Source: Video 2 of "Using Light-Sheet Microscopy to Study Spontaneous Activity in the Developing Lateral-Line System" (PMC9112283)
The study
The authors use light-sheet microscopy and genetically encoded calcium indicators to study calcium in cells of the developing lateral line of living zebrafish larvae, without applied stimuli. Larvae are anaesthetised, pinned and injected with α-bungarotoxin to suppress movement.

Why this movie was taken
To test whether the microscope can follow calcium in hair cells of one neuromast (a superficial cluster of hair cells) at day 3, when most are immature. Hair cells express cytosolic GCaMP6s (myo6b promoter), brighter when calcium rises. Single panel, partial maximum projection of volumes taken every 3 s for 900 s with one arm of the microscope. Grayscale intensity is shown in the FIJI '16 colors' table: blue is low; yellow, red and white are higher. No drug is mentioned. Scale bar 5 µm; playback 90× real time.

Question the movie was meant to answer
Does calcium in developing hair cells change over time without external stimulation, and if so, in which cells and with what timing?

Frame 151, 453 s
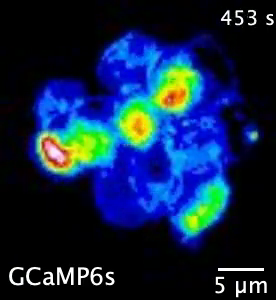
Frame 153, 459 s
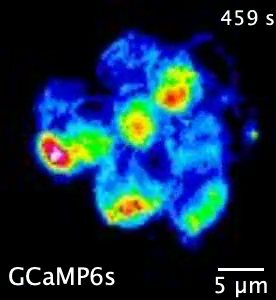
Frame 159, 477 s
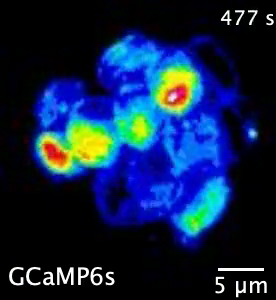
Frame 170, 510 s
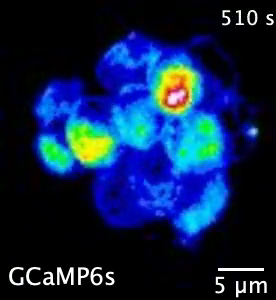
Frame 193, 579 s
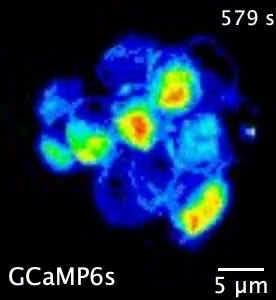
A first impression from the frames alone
Single margin-initiated, whole-cell calcium discharge in an otherwise silent cell, unlike the bouts of the active hair cells. At 459 s the outer margin is high while the interior is only moderately raised. At 462 s the hot zone is larger and most of the body is raised, and by 477 s the signal has gone. The event happens once in 900 s. The active cells instead brighten repeatedly, usually around a central core. A slow inward spread, rare occurrence and fast reset suggest a regenerative store-release wave or a large local influx, possibly a separate signalling mode in an immature or supporting-like cell. Identity and mechanism are inferred. Slices within each volume are acquired at different times, so a fast rise could look partly like spread.

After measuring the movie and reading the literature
Quiet cell fires one spreading calcium pulse
One nearly silent cell in a young fish's flow-sensing organ lit up once in 15 minutes: calcium rose first near its outer end, took about 12 seconds to fill the cell, then vanished within about 6 seconds, and the cause was not tested.

The tests that would settle the cause (a cell-type marker, bundle staging, isradipine and thapsigargin scored on this kind of event) cannot be run on this movie. The claim therefore stays at one event in one of nine outlined cells.

That event is real. A dim cell at the lower margin of the rosette stays near background for 900 s and discharges once. It starts at 456 s as a patch about 2 µm inside the outer edge, and the inner side follows, reaching its maximum at 468 s, one frame after the patch has peaked. By 474 s it is dark. The patch reached 13.5 of 15 display levels against an out-of-event SD of 0.2. The fraction of local peak at 459 s falls from 0.76 at the seed to about 0.24 beyond 3.75 µm, while the fall is nearly synchronous. Slice timing cannot produce this: each volume took 200 ms every 3 s.

Is it unlike active cells? Only partly. Its outer third led by 3.1 s, while active cells had a median lag of -0.1 s. But 8 of 121 of their events were outer-first by at least 2 s, 18 were inner-first, and Movie 5 leaned outer-first in 13 of 49. The distinguishing feature is the combination of silence, focal outer start and whole-cell filling, not direction alone.

The best account is a basal calcium source that stays open about ten seconds while calcium fills the cell. Outer-equals-basal is inference from neuromast anatomy; CaV1.3 is inference from the paper's mutants and drugs. A store-driven wave is less likely but open, because thapsigargin was scored on a whole-neuromast average. A supporting-like cell is also open: one event in 900 s fits the supporting-cell rate (about 0.00125 per s) much better than the hair-cell rate (about 0.03 per s), and the 10 s width is close to their 9 s. The hair-cell reporter, and a slow rise with a fast fall that nearly reverses the published supporting-cell pulse, argue against it.

Solitary firing is already plotted for hair cell 5 in Fig 1B2 and Supp Fig 2c2. Its movie event is nearly whole-cell in its first 5 s frame and not outer-first, so the spread is not replicated. What is left as new is one example of slow, outer-first filling of a quiet myo6b-labelled cell. I class it as a new case of a known kind, of modest interest.

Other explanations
Store-release wave within a hair cell, about 0.22. For: slow spread, whole-cell signal, rarity. Against: amplitude falls with distance (11.5 to 3.8-5.3 levels), where a regenerative front should hold its height; SERCA block spared hair-cell activity, though that is a whole-neuromast average that could miss one rare event.

Supporting-like cell with leaky label, about 0.18. For: the rate (1 per 900 s, 0.0011/s) matches supporting cells (about 0.00125/s) far better than hair cells, and FWHM 10 s is near their 9.06 s mean; the cell is dim. Against: myo6b hair-cell reporter; the published supporting-cell event is apex-first, fills in 0.5 s, peaks at about 2 s and decays over about 10 s, whereas this one rises in 12 s and falls in 6. Three of four scored Movie 3 events rise within 1-2 frames, but one is slow, as are some in Movie 4, so shape is not decisive.

Bundle-driven entry upstream: compatible with the leading account; bundle not visible.

Efferent drive, under 0.03: α-bungarotoxin injected; no correlation in the paper.

Slice timing, under 0.02: a volume takes 200 ms every 3 s; the spread spans four volumes.

Neighbour bleed, drift or damage, under 0.05: adjacent L2 and LR do not change in step; the cell is unchanged afterwards. Cell L, two cells away, is bright at 438-468 s, not coupled at its other bouts.

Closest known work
Nearest: PMC9112283 (source, opened). Same preparation; autonomous CaV1.3-dependent hair-cell events; one solitary event plotted (HC5). It differs in showing within-cell spread only for a supporting cell (apex-first, 0.5 s). Left as new: one example of slow outer-first filling of a quiet myo6b-labelled cell.

PMC6879205 (opened, keyword passages): spontaneous CaV1.3-linked presynaptic calcium with mitochondrial uptake at 3 dpf. Same kind of event; membrane indicator; no whole-cell spread in the passages read.

PMC5895622 (opened, keyword passages): most hair cells synaptically silent under stimulation. Same in cell-to-cell difference; evoked, mostly older larvae.

PMC7612129 (opened, keyword passages): hair-cell development and evoked calcium; no solitary wave in the passages read.

PMC7399380 (abstract only): calcium-induced release in chick hair cells. PMC11625566 (opening only): uncaging-evoked store release in rodent hair cells.

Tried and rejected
Slice timing: rejected by the 200 ms volume time. Plane-fit wave speed (1.9 µm/s, R2 0.29): dropped, the front is radial.

Direction test on ordinary events, the reader's refutation test, run in a check: outer-first by >=2 s in 8 of 121 events (18 of 121 inner-first) in Movie 2. So outer-first is unusual in active cells but not absent, and "unlike the active cells" is narrowed. These lags are noisy on overlapping bouts (range -16 to +14 s), so the 8 may include scoring error. Movie 5 leans outer-first (13 vs 2 of 49), which also weakens uniqueness.

Derivative correlation of outer and inner halves peaked at zero lag in 6 of 6 active cells (0.76-0.96). Single events in LR (590 s) and R (225 s) have half-rise spreads of 5.6 and 8.2 s; their direction is inner-first by 1.5 s and outer-first by 0.6 s.

Not possible here: cell identity, maturity stage, drug response, slice-resolved origin in depth (only a partial maximum projection), and a repeat of the event.

